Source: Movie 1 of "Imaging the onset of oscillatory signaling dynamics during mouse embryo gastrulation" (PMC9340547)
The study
The authors adapt a commercial light-sheet microscope (Zeiss Lightsheet Z.1) to culture and film live post-implantation mouse embryos, and use it to study signalling dynamics with fluorescent reporters.

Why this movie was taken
It is part of the test of the customised culture and mounting setup. One embryo, dissected at embryonic day 6.5 (mid-streak stage at the start), is filmed in bright field; no fluorescent marker is shown and its genotype is not stated. Only the ectoplacental cone, at the proximal tip, is held in agarose in a capillary suspended from above; the rest hangs free in perfused medium. In the related figure anterior is to the left. Single panel. Images were taken every 20 min but are shown about 1 h apart, because some acquisitions failed. The movie covers 40 h. The printed clock (h:min) appears to restart after 24 h, so the final 16:00 is probably 40 h. The field of view was readjusted at 16:20 h, so a jump in position there is not embryo movement. Scale bar 100 µm.

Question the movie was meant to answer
How do the size, shape and visible structure of an embryo change over time in this culture setup?

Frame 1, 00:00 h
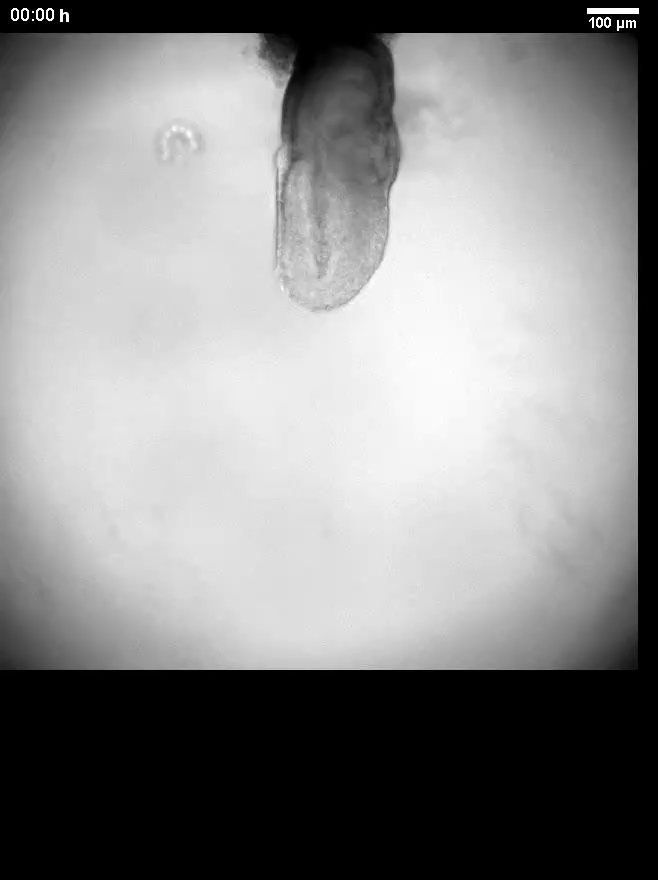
The mouse embryo at this stage is an egg cylinder. A cup of epiblast, which will form the whole body, surrounds the narrow proamniotic cavity and joins extraembryonic ectoderm proximally; visceral endoderm wraps both, and the ectoplacental cone caps the proximal end. Known work shows that Nodal, BMP and Wnt signals exchanged between these tissues place the primitive streak posteriorly. There, epiblast cells undergo epithelial-mesenchymal transition and spread as mesoderm and definitive endoderm, while the remaining epiblast proliferates rapidly. The visceral endoderm absorbs nutrients from the medium, as no circulation exists yet. The experiment asks whether an embryo held only by its cone can keep growing and remodelling.

The embryo begins as an intact, compact cylinder, about 220 µm wide with over 500 µm visible below the mount. Its pale, fine-grained distal half is the embryonic region, where epiblast lines a slit-like central cavity; the darker proximal half is extraembryonic tissue, which absorbs or scatters more light. The posterior wall looks broader and greyer than the anterior one, which fits mid-streak mesoderm accumulating there, although bright field cannot identify those cells. No headfolds, allantois or enlarged cavities are apparent, so gastrulation is still at an early stage.

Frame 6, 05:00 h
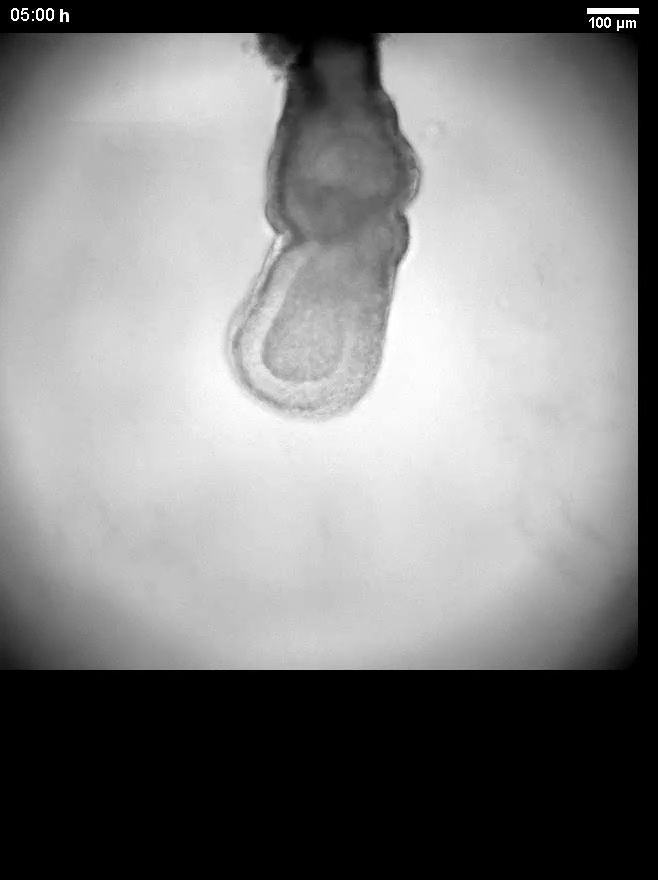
The embryo is growing and opening its internal cavity. The embryonic half, measured from the anterior notch at its extraembryonic boundary to the distal tip, lengthens by roughly a quarter and widens from about 210 to 280 µm. Rapid epiblast proliferation probably supplies the cells, while fluid accumulation would expand the lumen. The slit first develops a curved distal end, then broadens until, by 05:00, a thick pale epiblast wall outlines a wide cup anteriorly and distally. Slight rotation or refocusing could exaggerate this opening, but not the wider outline.

The tip descends about 200 µm, fastest before 01:20. Much of that comes from extraembryonic tissue lengthening or emerging below the mount, so settling or slippage probably adds to growth.

The extraembryonic region bulges above a deepening constriction at the boundary, and its centre becomes paler, perhaps through early cavity formation. The posterior side remains less clearly layered, compatible with continuing mesoderm accumulation, but ingression itself cannot be resolved.

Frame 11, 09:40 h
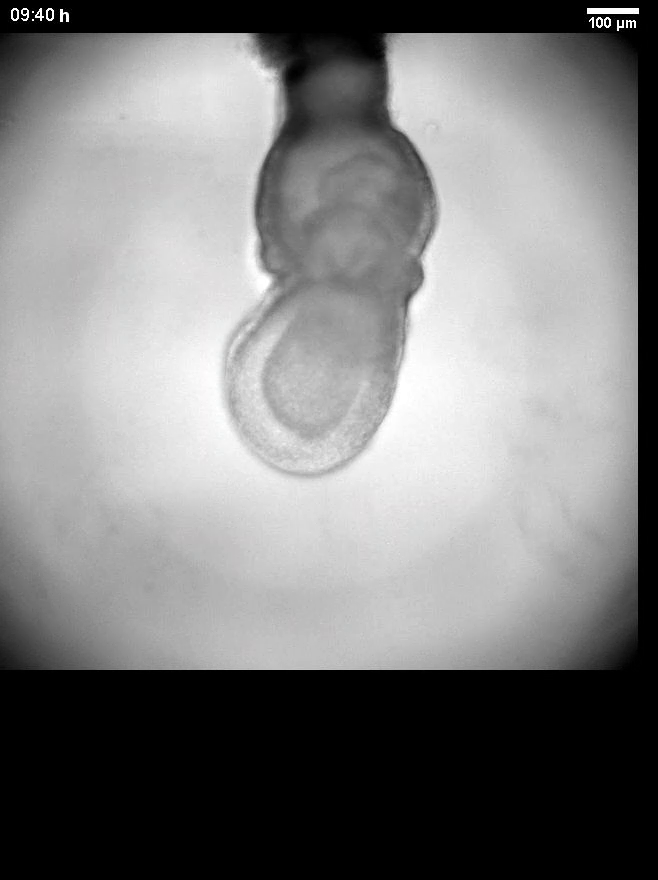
The extraembryonic region is now leading the remodelling: it swells from about 290 to 350 µm wide, and its lumpy outline becomes smooth and taut by 07:00, as expected if fluid is inflating it from within. An arched boundary sharpens there from 05:40. Beneath it, next to the embryonic half, a small pale pocket about 50 µm across appears at 07:00 and enlarges frame by frame to a rounded compartment about 130 µm across by 09:40. In mouse embryos, lacunae in the posterior extraembryonic mesoderm merge into the exocoelom, which swells a single amniochorionic fold that bulges into the proamniotic cavity (PMC3163621). The lower compartment is probably the exocoelom forming: focal depth could overlap contours, but steady growth over four frames is harder to explain that way.

The embryonic half grows more modestly, widening to about 330 µm and lengthening only slightly. Its distal wall stays thick as the cup broadens, so proliferation probably offsets thinning by stretch. The tip descends another 110-120 µm, mostly through extraembryonic lengthening or further emergence from the mount. No headfolds or distinct allantois are visible.

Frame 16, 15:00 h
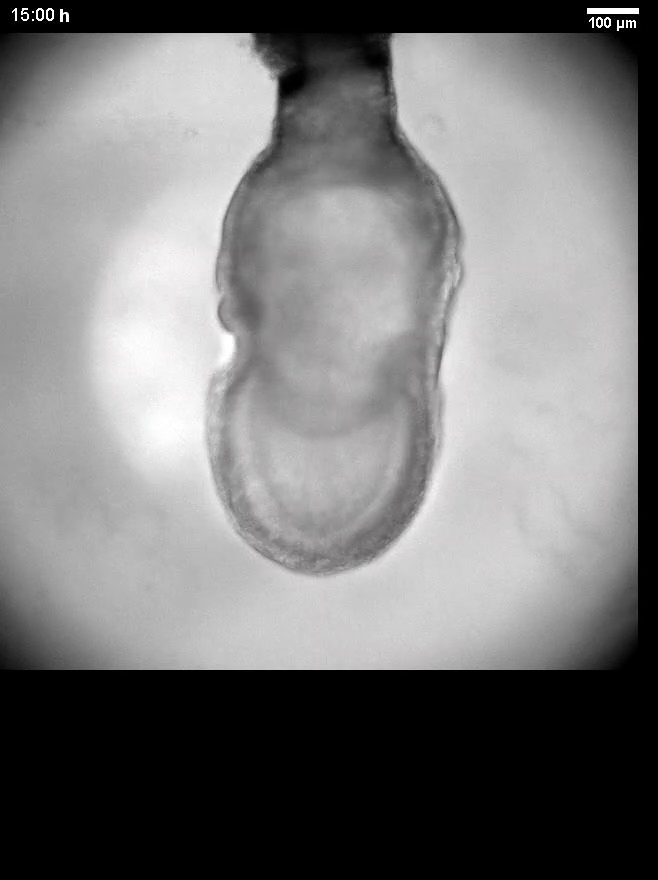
The embryo is dividing its interior into large fluid-filled cavities. The lower extraembryonic compartment, the likely early exocoelom in the last note, grows from 11:00 and by 13:00–15:00 belongs to one pale space about 480 µm long. Its curved floor descends faster than the embryo elongates, ending about 170 µm below the anterior notch. This strengthens the exocoelom reading: the floor is probably the forming amnion, roofing the amniotic cavity above the epiblast cup. Bright field cannot show whether the amnion has closed, or resolve chorion and ectoplacental cavity.

Both halves widen, extraembryonic from about 350 to 470 µm and embryonic from 330 to 455 µm, so the waist becomes shallower. The cup's wall stays thick, suggesting proliferation and mesoderm spread keep pace with the expansion. Fluid entry probably drives much of the volume gain.

A dark thickening persists from 13:00 at the posterior junction, probably the posterior amniotic fold or an early allantoic bud. Headfolds are not yet evident.

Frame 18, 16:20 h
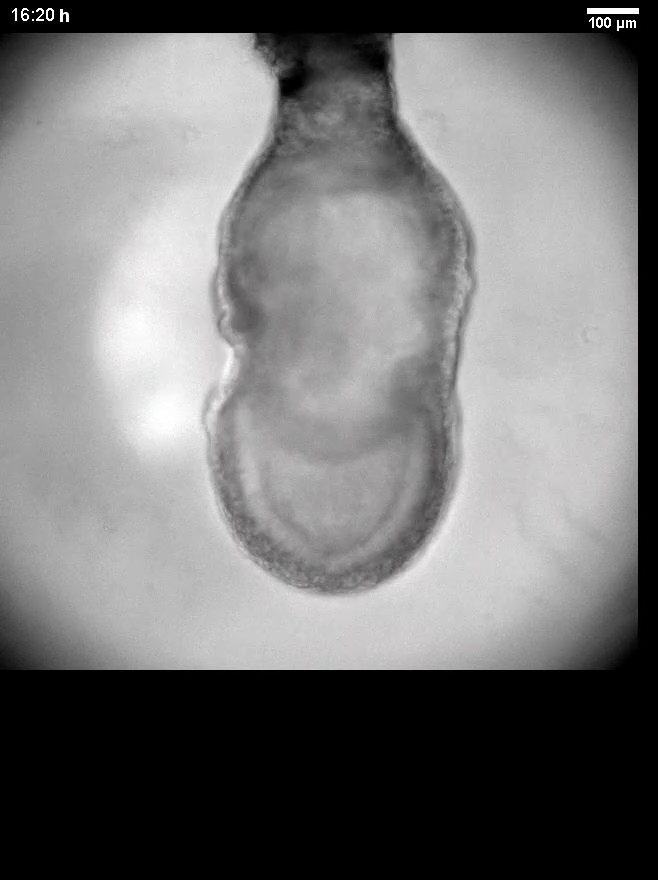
The embryo keeps widening while the tissue at its posterior junction becomes more distinct. By 16:00 the dark thickening there projects as a rounded mass into the probable exocoelom, and it remains at 16:20, though less crisply. This favours an early allantoic bud over a simple amniotic fold. In mouse embryos, posterior extraembryonic mesoderm builds the allantois, which later reaches the chorion and supplies umbilical vessels; bright field cannot identify those cells here.

The extraembryonic half broadens from about 470 to 495 µm and the embryonic half from about 455 to 490 µm, probably through continued fluid entry and proliferation. The tip and the presumed amnion descend about 40–45 µm, but the anterior notch moves almost as far. Most of the descent therefore arises proximally, or from emergence below the mount, and the amniotic cavity keeps roughly its depth.

The outer layer, presumably endoderm, looks more granular at 16:20, probably because the focus changed. Headfolds remain undetected.

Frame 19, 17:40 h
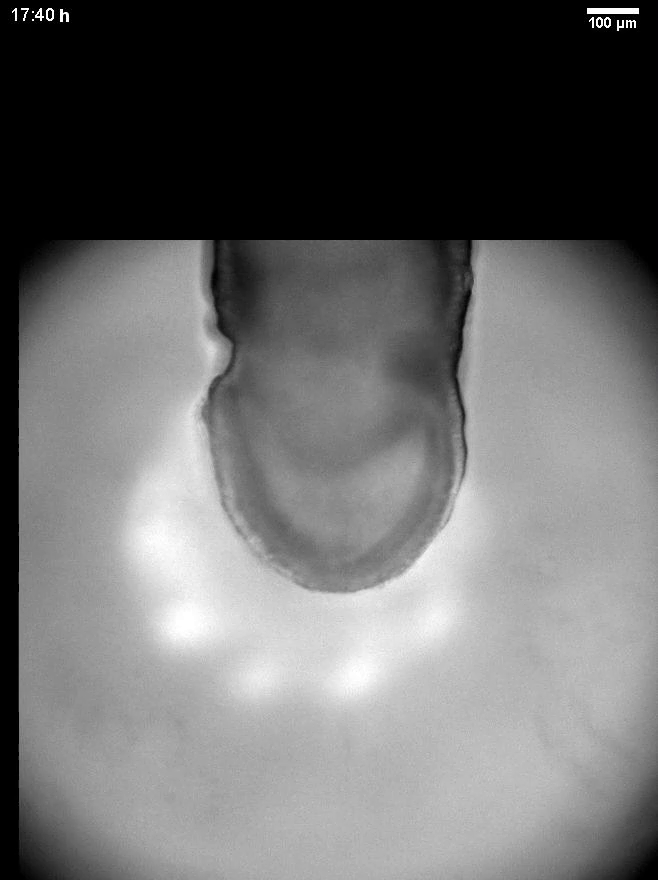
The embryo holds its organisation through the field readjustment, with only slight growth visible. Its embryonic half measures about 505 µm across, against about 490 µm before, while the distance from anterior notch to distal tip stays near 470 µm. So small a difference could come from refocusing, so no faster expansion is evident. The proximal extraembryonic region is now out of view, so its growth cannot be judged.

The posterior mass persists as a dark, rounded bulge into the probable exocoelom. Its reappearance under changed focus and illumination supports a real allantoic bud, which would grow by proliferation and by adding mesoderm from the posterior streak. Below it, the presumed amnion still forms a continuous-looking curved floor, perhaps 20 µm closer to the tip, as if exocoelomic fluid were bowing it into the amniotic cavity; focus could also explain that shift.

The outer layer's granularity has faded with the new focus, consistent with the earlier optical reading. Headfolds remain undetected.

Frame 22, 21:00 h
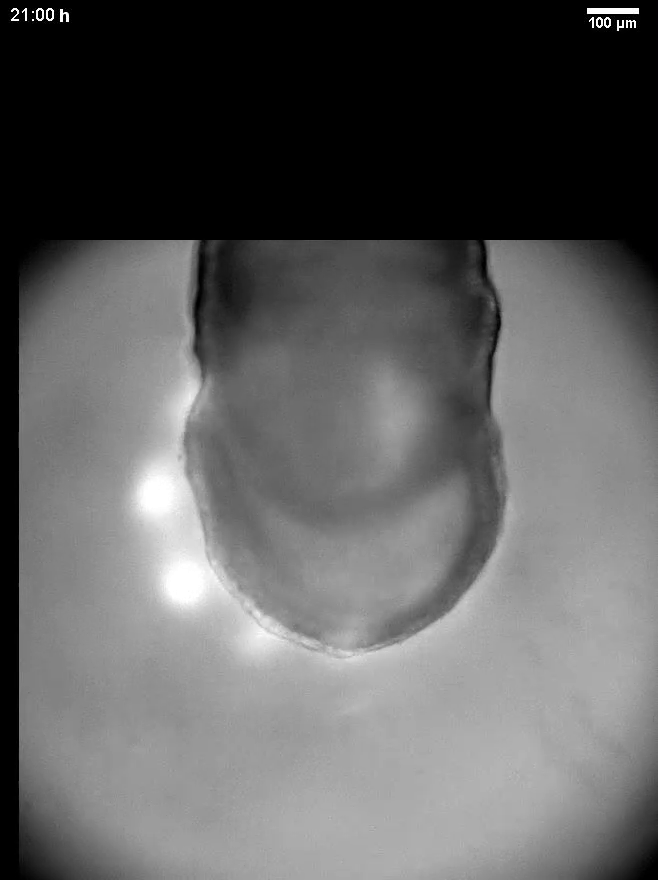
The embryo widens markedly here, most in its embryonic half, which goes from about 500 to 610 µm across and shows growth at every step since 17:40. The visible extraembryonic part widens somewhat less, from about 475-505 to 555-590 µm along its length, and the anterior notch flattens into a shallow dip. The small change at 17:40 was therefore not a lasting slowdown. Epiblast proliferation, mesoderm spread and fluid entry into the cavities probably combine, though slight rotation could add to the width.

The distal tip descends about 120 µm, but the anterior notch moves roughly 80 µm with it, so the cup itself lengthens modestly and becomes rounder. The presumed amnion stays a continuous curved floor and moves down nearly as far as the tip, so the amniotic cavity broadens more than it deepens.

The posterior mass persists with blurrier edges and no clear elongation toward the chorion. The distal wall looks pale and thin, but a bright spot behind it prevents calling this a node. Headfolds remain undetected.

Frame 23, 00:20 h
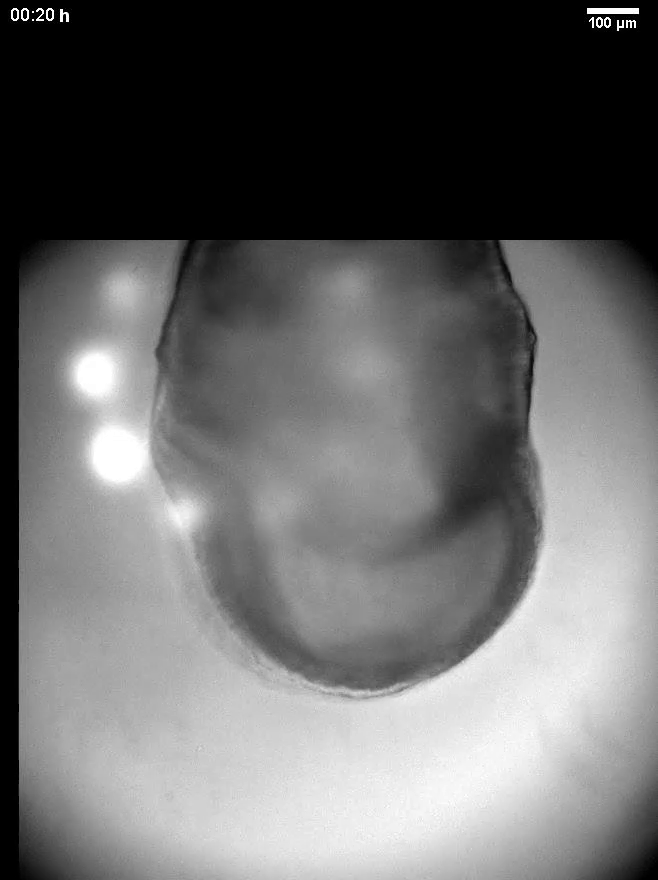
The embryo keeps expanding, and its epiblast-derived wall now reads as thick tissue. If the clock restarted, about 3 h 20 min have passed. The maximum width rises from about 610 to 750 µm, with the visible extraembryonic part broadening similarly, as expected if the exocoelom and yolk sac are enlarging. The tip and presumed amnion both descend about 75-80 µm, so the amniotic cavity keeps its depth.

The anterior and distal wall is now a dark, continuous band, thickest anteriorly. This could be neural plate thickening over mesoderm before headfold elevation, but rotation or refocusing could also expose it; no discrete fold is visible. The thin distal wall noted at 21:00 was therefore probably optical.

The posterior mass is darker and more sharply defined where it meets the amnion, supporting a growing allantoic bud, though its proximal limit is too blurred to show elongation. A translucent layer outside the anterior wall may be endoderm lifting away or an out-of-focus flank.

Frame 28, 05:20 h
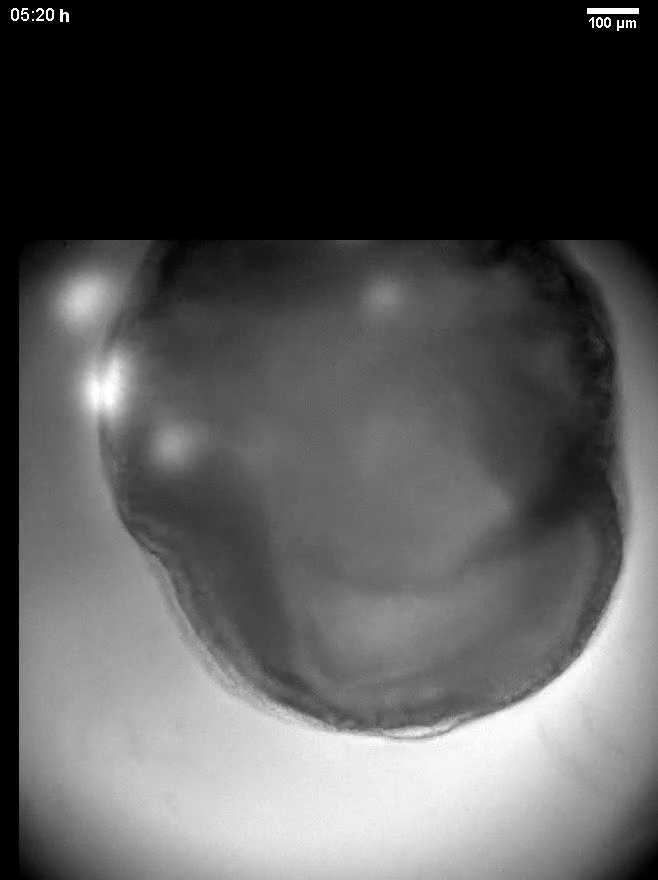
The embryo is expanding laterally, and its anterior tissue now stands out as a thick wedge, probably the anterior neural plate with underlying mesoderm starting to form a headfold. Maximum width rises from about 750 to 1,000 µm, almost all by 04:00, while the tip descends only about 80 µm. The extraembryonic half widens as much as the embryonic half, so fluid in the exocoelom and yolk sac growth probably contribute strongly; rotation may exaggerate this.

From 02:40 the anterior wedge rises beside the amnion and a notch reappears outside it. A second contour inside the distal wall, clear from 01:00 to 04:00, fits distinct tissue layers, but no separate fold is resolved.

The posterior mass stays broad and anchored, consistent with an allantoic bud without clear elongation. Beyond it, the yolk sac wall becomes dark and bumpy from 02:40. Known development places blood islands there about now, but vacuolated endoderm coming into focus could look similar.

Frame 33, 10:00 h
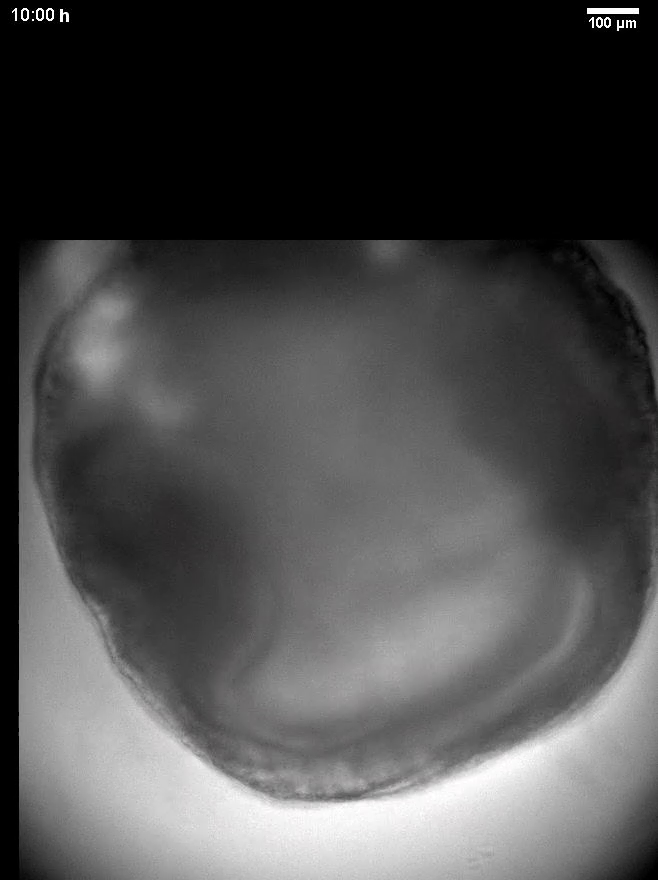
The embryo is probably entering early headfold stage: the anterior wedge thickens into a bulky mass whose rounded distal edge overhangs the amniotic cavity by 09:00-10:00. Neural plate growth and bending over underlying mesoderm would produce this. The shape strengthens the headfold reading, though only one blurred profile is visible and refocusing could add to its bulk.

From 07:00, a sharper inner contour follows the posterior and distal cup, and by 09:00 a dark inner band lies over a paler, granular outer zone distally. This suggests an epithelial plate over mesoderm and endoderm, but bright field cannot assign the layers.

Width rises steadily from about 1,000 to at least 1,170 µm, with the posterior edge reaching the field limit. The tip descends about 125 µm, but the anterior notch follows and flattens, so the cup broadens without clearly deepening. The tip also shifts anteriorly and the presumed amnion tilts, suggesting some rotation or uneven growth.

The posterior mass looks larger but blurrier; allantoic contact with the chorion cannot be judged.

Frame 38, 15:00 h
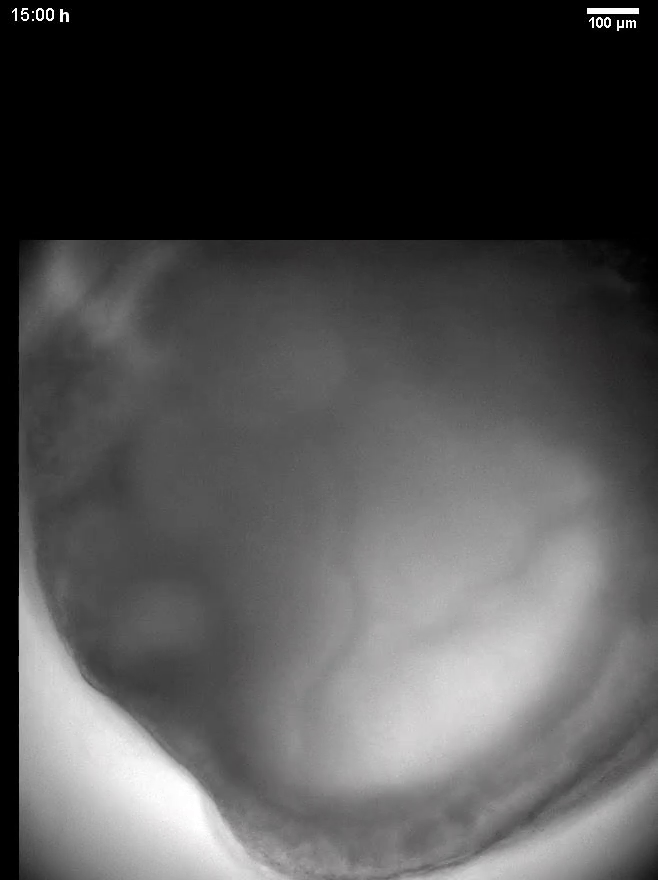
The embryo is still expanding and folding anteriorly, and its trunk may be starting to segment. At 13:20 the distal wall contains two or three adjoining blocks about 85-105 µm long, lying between the inner epithelium and the outer surface, where the wall was only lumpy at 12:00. They are probably the first somites, which fits early somitogenesis, the reported end point of this culture. The reading stays tentative: clefts are not sharp, and the blocks blur again by 15:00.

The anterior mass meets the amniotic cavity along a sinuous edge, reaching roughly 150 µm farther posteriorly. The distal tip shifts the same way, so growth and rotation both probably contribute. From 12:00, the outer surface between this mass and the tip becomes concave. In mouse embryos endoderm folds beneath the headfolds to form the foregut pocket; this concavity could be its beginning, or a tilted yolk sac boundary. A pale round patch inside the mass from 13:20 may be a cavity, a gap between folds, or merely out-of-focus lamp light.

The tip descends steadily by about 150 µm, while the amnion moves less. The amniotic cavity therefore appears to deepen as well as broaden, probably through fluid entry and epithelial growth. The posterior margin leaves the field by 12:00 and the anterior one nearly does, so total width and allantoic progress can no longer be judged.

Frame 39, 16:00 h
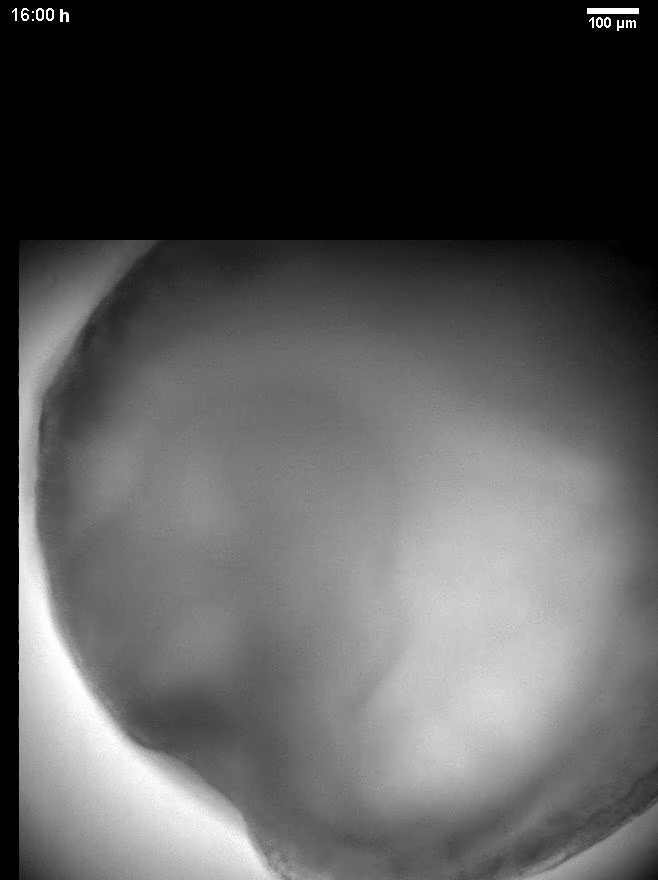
The yolk sac side of the embryo moves strongly over this last hour, while the distal end barely does. The proximal edge of the anterior concavity moves about 160 µm distally and 130 µm posteriorly, and the edge of the anterior mass roughly 85 µm posteriorly, but the flank beside the distal tip shifts only about 30 µm. The embryo therefore does not simply drop as a whole: tilting, or the yolk sac bulging distally, probably dominates, with a focus change also possible.

Proximal to the concavity, the anterior surface forms a smooth, taut dome with a thin, dark outer layer, as expected of yolk sac stretched over a fluid-filled exocoelom. The dome bulges over the concavity and sharpens it, so this is probably where yolk sac meets embryo; in mouse embryos the foregut opening lies near that junction, so a foregut pocket is not excluded. Inside the dome, the anterior mass now shows a faint rounded proximal crest, about 450 µm wide and separate from the outer wall. This supports a tall headfold rather than overlying yolk sac alone. The presumed amnion is no longer resolved.

Over probably 40 h, a cylinder about 220 µm wide became a multi-cavity embryo over 1,150 µm across, its cavities still inflated, so culture sustained growth and remodelling. Somites remain tentative, and heart and allantoic contact with the chorion cannot be assessed.

